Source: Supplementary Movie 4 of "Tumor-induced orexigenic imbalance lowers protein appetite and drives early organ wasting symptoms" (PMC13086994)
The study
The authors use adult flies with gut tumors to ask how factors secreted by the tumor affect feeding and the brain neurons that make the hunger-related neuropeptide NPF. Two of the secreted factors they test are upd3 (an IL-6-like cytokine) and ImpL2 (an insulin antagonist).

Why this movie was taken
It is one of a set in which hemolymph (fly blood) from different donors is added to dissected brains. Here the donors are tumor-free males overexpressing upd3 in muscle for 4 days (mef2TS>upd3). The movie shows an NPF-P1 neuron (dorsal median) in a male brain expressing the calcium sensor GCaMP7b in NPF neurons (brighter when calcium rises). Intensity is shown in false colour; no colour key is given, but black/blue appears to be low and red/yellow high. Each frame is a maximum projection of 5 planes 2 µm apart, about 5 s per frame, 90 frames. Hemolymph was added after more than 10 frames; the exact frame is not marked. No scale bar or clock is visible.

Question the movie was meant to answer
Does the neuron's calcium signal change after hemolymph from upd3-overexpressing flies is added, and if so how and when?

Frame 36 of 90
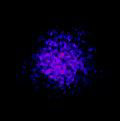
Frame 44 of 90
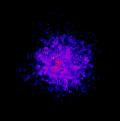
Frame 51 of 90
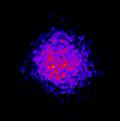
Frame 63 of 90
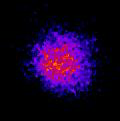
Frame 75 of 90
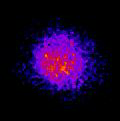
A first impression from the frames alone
The neuron shows a delayed, S-shaped calcium rise to a held plateau, with no fast peak. Seen: GCaMP7b signal leaves its trough between about frames 35 and 40, regains the starting level near frame 44, climbs fastest around frames 44 to 54, and holds near 1.8 to 1.9 times the early level from about frame 60 to 75. Known: GCaMP7b responds in seconds or less, so a climb lasting about two minutes is set by the cell or its inputs rather than by sensor speed, although the sensor's cooperative calcium binding can exaggerate the S shape. Inference: if hemolymph arrived near frame 11, a lag of two minutes or more followed by a stable new set point suggests slow penetration, relay through other cells, slow modulation of ion channels (for example through a G-protein-coupled receptor) or nutrient sensing, rather than direct fast transmission. It is also early for a purely transcriptional JAK/STAT effect of upd3. The earlier notes say control hemolymph gives a similar rise, so a shared blood component is a simpler cause than upd3.

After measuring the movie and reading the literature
Fly hunger neuron brightens slowly after blood added
In this one neuron, the calcium signal starts to climb about two minutes after fly blood is apparently added and reaches a higher level that slowly sags; control blood can do the same, only one of three neurons given upd3 blood shows this clean S-shape, and the paper already plots it.

What is untested comes first. I found no buffer-only addition, tracer or calcium-insensitive reference trace, so why the rise is late cannot be decided. One movie is one neuron.

The late rise in Movie 4 is there. Relative to frames 1-10 the soma reaches a smoothed low of 0.68 near frame 31, breaks upward near frame 37.5, recrosses baseline at frames 44-45 and reaches 1.8 at frame 60. It is a ramp without a fast peak. If frame 11, dim and displaced, marks the addition, the lag is about 130 s.

Several measurements cut against a simple reading. The plateau sags to 1.5. The signal was already falling 1.25% per frame before frame 11, and that trend alone predicts the trough, so the dip here is not shown to be a response to blood. The cell's apparent area jumps at frame 11, probably from a focus shift, and grows another 19% during the rise. Focus may therefore add to the size, although brightness rises 2.3-fold and Movie 3 makes a similar rise with nearly constant area. The paper's apparently matching trace peaks near 1.5 times baseline.

A late rise above baseline occurs in 3 of 6 movies: upd3 and both controls. In the paper's individual traces it occurs in 8 of 8 control cells, some weakly, and in no ImpL2 cell. But only 1 of 3 upd3 cells has this clean S-shape; about 2 of 5 tumour-blood cells also rise modestly. The early dip is large with control blood and small with upd3 blood, so the two are not identical. The narrower conclusion is that upd3 is not needed for a late rise; a common blood component is the simplest cause but is inferred.

Slow responses in dissected fly brains are known: PMC8089096 reports them for glucose-responsive feeding neurons and suspects penetration. Here prompt dips beyond the earlier trend in Movies 1, 2 and 3 suggest that something acts within tens of seconds, so penetration may not be the whole delay. Receptor modulation, relay and nutrient sensing remain untested ideas, and 'stable set point' is contradicted by the sag.

The paper already states that control blood gives a post-inhibitory excitation and that upd3 blood does not prevent it, and plots it in Fig. 2h, Fig. 3h and Supplementary Figs 2e and 3g,j. What is left is only a verbal description of the delay. The finding is real, largely ordinary and already in print; buffer-only addition with the mCherry channel as reference would be the decisive next test.

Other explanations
1. Addition of liquid itself (buffer, volume, temperature) or recovery from it. For: 100 ul of HL3-diluted hemolymph is added to 150 ul; no HL3-only trace found. Against: the same addition with ImpL2 blood gives 0 of 3 neurons above zero late, unless ImpL2 blocks such a rebound. Test cannot be run. About 20%.
2. Focus or movement. For: area jump at frame 11, and 19% area growth during the rise with r = 0.84. Against: peak level rises 2.31-fold; Movie 3 shows a similar rise with area only 929 to 999 px from frames 30-37 to 57-65. A main cause about 15%; a contributor more likely.
3. upd3 as cause of the rise. Against: controls rise too (8 of 8 plotted cells, some weakly). Under 5%. An upd3 effect on the early dip is not excluded.
4. Slow receptor modulation, relay through other cells, nutrient sensing. Compatible, none tested; not exclusive with the best explanation.
5. Sensor or display exaggeration. Alters size, not presence or timing; contributor only.

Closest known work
PMC13086994 (source, opened): the same curve, already plotted; nothing left as new except describing the delay in words.
PMC8089096 (opened), nearest other paper: D-glucose responses of TAKR99D neurons and insulin-producing cells are much slower ex vivo than in vivo, called a common ex vivo problem and tentatively blamed on penetration. Same: slow response of feeding-related neurons in dissected adult fly brain. Differs: glucose perfusion, other neurons, no hemolymph.
PMC6170445 (opened): amino acids give oscillating or tonic calcium responses in DH44 neurons ex vivo. Differs in stimulus and cells.
PMC6076267 (not opened; abstract opening only): larval NPF neurons and food odour.

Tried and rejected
Duplicate frames, saturation: none. A dip-then-rebound account of Movie 4: not supported, because the fall before addition already predicts the trough; dropped. 'No focus change during the rise': withdrawn, area grows about 19%. Local hot spot: core, rim and all halves rise, unequally (core 1.49, rim 2.08), confounded by the frame-11 shift. upd3-specific sharpness: Movie 4 is faster (16.6 frames) than Movie 3 (23.5) and Movie 1 (32.1), but the other two upd3 cells are slower and lower. Searches (title and abstract, open papers) returned no other study putting hemolymph on NPF neurons. Not possible here: buffer-only, tracer, tetrodotoxin, channel block, mCherry ratio.

